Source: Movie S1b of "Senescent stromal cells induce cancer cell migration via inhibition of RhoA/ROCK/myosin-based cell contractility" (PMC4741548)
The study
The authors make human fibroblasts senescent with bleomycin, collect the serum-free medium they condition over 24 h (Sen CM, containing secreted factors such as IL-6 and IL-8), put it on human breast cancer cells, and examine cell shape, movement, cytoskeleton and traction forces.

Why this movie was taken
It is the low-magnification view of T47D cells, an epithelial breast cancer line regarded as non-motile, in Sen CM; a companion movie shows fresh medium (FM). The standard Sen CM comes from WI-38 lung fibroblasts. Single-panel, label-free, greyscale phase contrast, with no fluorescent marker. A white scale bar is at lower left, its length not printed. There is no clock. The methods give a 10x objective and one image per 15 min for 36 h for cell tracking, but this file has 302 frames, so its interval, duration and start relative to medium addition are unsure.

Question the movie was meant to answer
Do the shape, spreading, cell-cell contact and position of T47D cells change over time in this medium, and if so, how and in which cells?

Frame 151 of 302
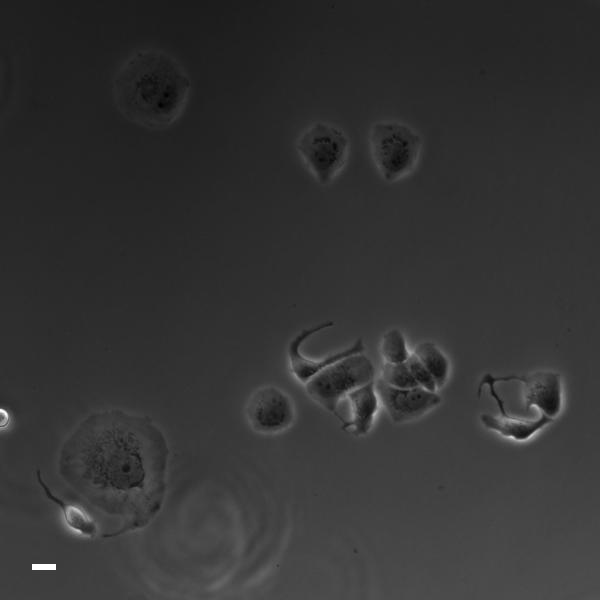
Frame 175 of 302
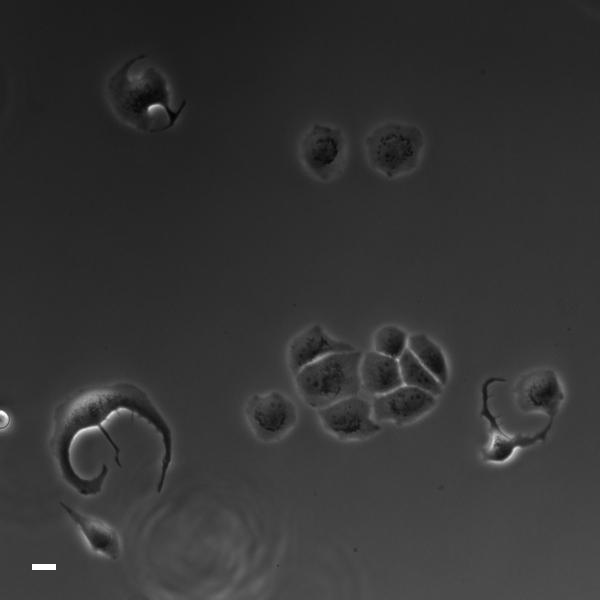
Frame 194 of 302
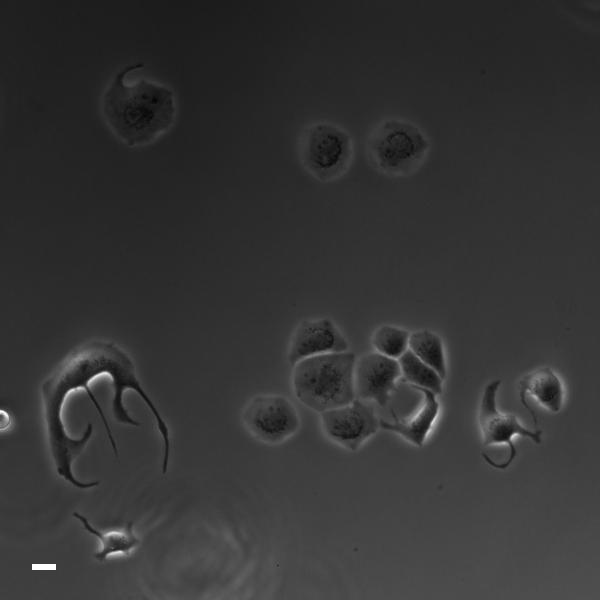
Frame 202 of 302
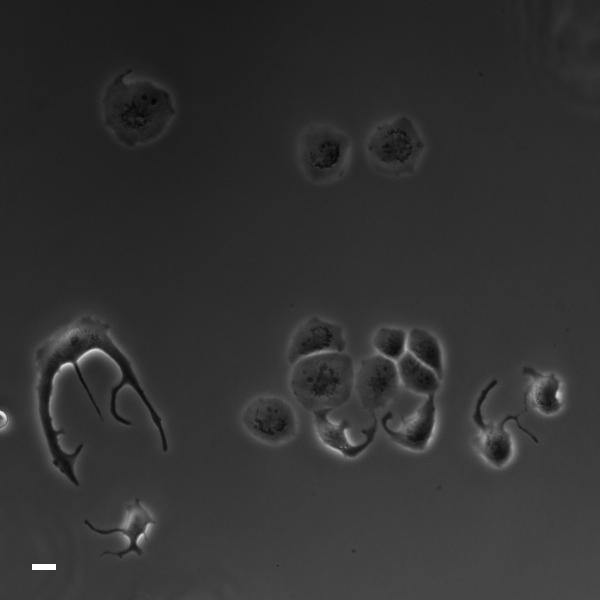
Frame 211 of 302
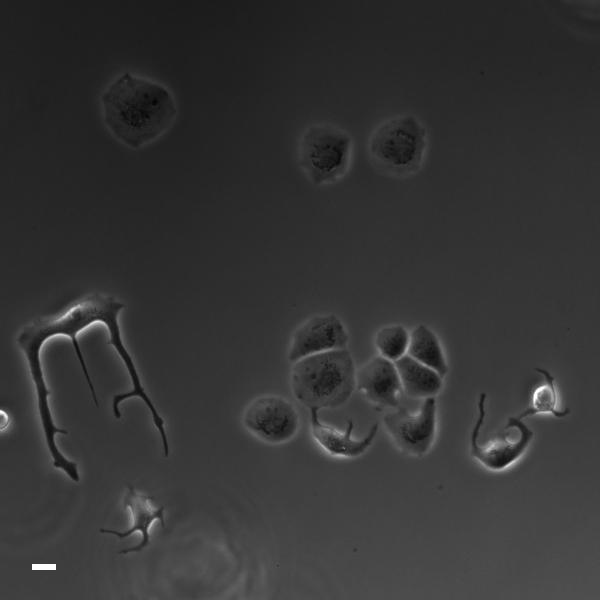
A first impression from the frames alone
Collapse often starts as a small round opening just inside the edge, then grows into a crescent. Seen: in several unconnected cells the first sign of collapse is a small, rounded clearing at or just inside an otherwise intact margin. It widens over a few frames while a thin rim or arc stays on the old perimeter. An ordinary edge retraction would move the whole margin inward. Established knowledge: in other cells, thin lamellae with reduced RhoA contractility can open round transcellular holes that grow, a process compared with dewetting. Inference: the lamella may rupture or dewet locally. If so, lowered tension resistance or extreme thinning could be the cause, rather than simply stronger contraction as the notes assumed.

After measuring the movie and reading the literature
Cell collapse starts as one rounded edge bay
In 8 collapse events from 6 flat breast cancer cells in medium from senescent fibroblasts, the cell gave way at one small spot at its edge, which widened into a round bay while parts of the old outline stayed as thin arcs; whether any of these began as a closed hole could not be settled.

The test that would decide this finding, whether a thin rim still closes the opening at its very first sign, could not be run reliably. First openings are a few pixels wide, and the intact thin edge itself has almost no contrast. So whether cells rupture inside the edge or peel at the edge stays open.

What is seen is simpler. In 8 of 8 collapse events examined, in 6 cells, the flat cell gave way at one place. A spot or notch at the margin became a rounded clearing and then a bay or crescent, while dark arcs remained along the old outline by eye. These events were chosen because they collapse, so they say nothing about how often collapse starts otherwise. In the three openings followed, the clearing came close to background brightness.

The reader's stronger claim, an opening inside an intact margin, was not shown in any event. At the first frame scored, 6 of 7 openings had a gap of 72-123 degrees without a dark rim; the seventh, against a neighbour, had 42; visibly closed rings gave 0-18. One large-cell event is an obvious edge notch. But in four events a spot came earlier than the scored frame, and a darker band outside the upper-left cell's spot at 219-221 leans the other way. Three enclosed rings seen later formed when arms closed round a bay.

The step repeats in S1c, with a spot at 10:15, a bay at 10:30 and arms at 11:00. S3a has bays in an already elongated cell. In fresh medium the two central spread cells stayed round in the frames sampled; one late brightening lies elsewhere in the field. Two drug movies begin after elongation.

My preferred reading, about 65%, is local loss of edge attachment between pinned stretches, which become the first tails. A hole that breaks its rim is about 20%. The cause is untested. The paper's endpoint data speak against stronger overall contraction: blebbistatin and Y27632 allow extensions, and Rho activation prevents them. They do not separate peeling from rupture.

The paper reports the collapse, shows the crescent in Fig 1d, 2f and 6c, and proposes cortex breakdown. RhoA-inhibited endothelial cells open enclosed tunnels at their thin periphery. What is left as new is modest: the single-spot start and tails as remnants of the old edge. Fast membrane-dye imaging from before onset would decide.

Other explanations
(1) True hole opening near the edge, rim broken within a frame or so (dewetting-like): about 20%. For: round clearing; ambiguous first spots in 3 events; darker band outside the UL spot at f219-221; lowered RhoA; Rho inhibitor alone gives a C-shaped cell round a bay (outline in Fig 6c). Against: open gap in 6 of 7 at first scoring; one clear edge notch; no enclosed opening seen at onset in any of 8.
(2) Local contraction burst: about 10%. For: fast collapse and bright rounded body. Against: lower traction in elongated cells; extensions in nearly all blebbistatin or Y27632 cells; Rho activator CN03 raises traction and cuts extensions to a few percent. Nocodazole, with traction at the FM level, also blocks extensions. All endpoint data, so a brief local contraction is not excluded.
(3) Bleb, vesicle or optical effect: about 5% for whole events; the isolated first spots could be this.
(4) Later closed rings as proof of holes: not supported in the 3 cases traced, where arms close round an existing bay.

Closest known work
Nearest, opened: PMC4741548, the source paper. Same cells, medium and collapse, with the crescent shown and cortex breakdown proposed. Left as new: only that collapse starts at one spot as a rounded bay and that the first tails are remnants of the old edge (8 events, 6 cells, plus S1c).
Opened in passages: PMC10959525. RhoA inhibition in endothelial cells opens transcellular tunnels preferentially at the thin periphery, treated as dewetting. Same: low RhoA, peripheral site. Different: enclosed openings seen with LifeAct that open and close; here no enclosed opening at onset was shown.
Not opened, abstracts only: PMC5490010 (actomyosin cable limits tunnel widening) and PMC8185649 (WAVE complex and sealing of transcellular holes). Search covered titles and abstracts of open papers only.

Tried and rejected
First-sign rim profiles: inconclusive, unusable in 3 of 6 cases. Rim-closure scan: hand-placed centres, script stopped in plotting so no overlay was checked, wrong direction at island f302. Old-outline retention number: confounded by darkening and contrary in the UL second event. Sudden-brightening screen: not specific to bays. One longer script returned nothing. Drug movies opened could not test onset; CN03, nocodazole and the remaining movies were not opened because all 5 openings were used. My earlier statement that fresh medium had no hits after f80 was wrong: there is one, at f174, away from the central spread cells.

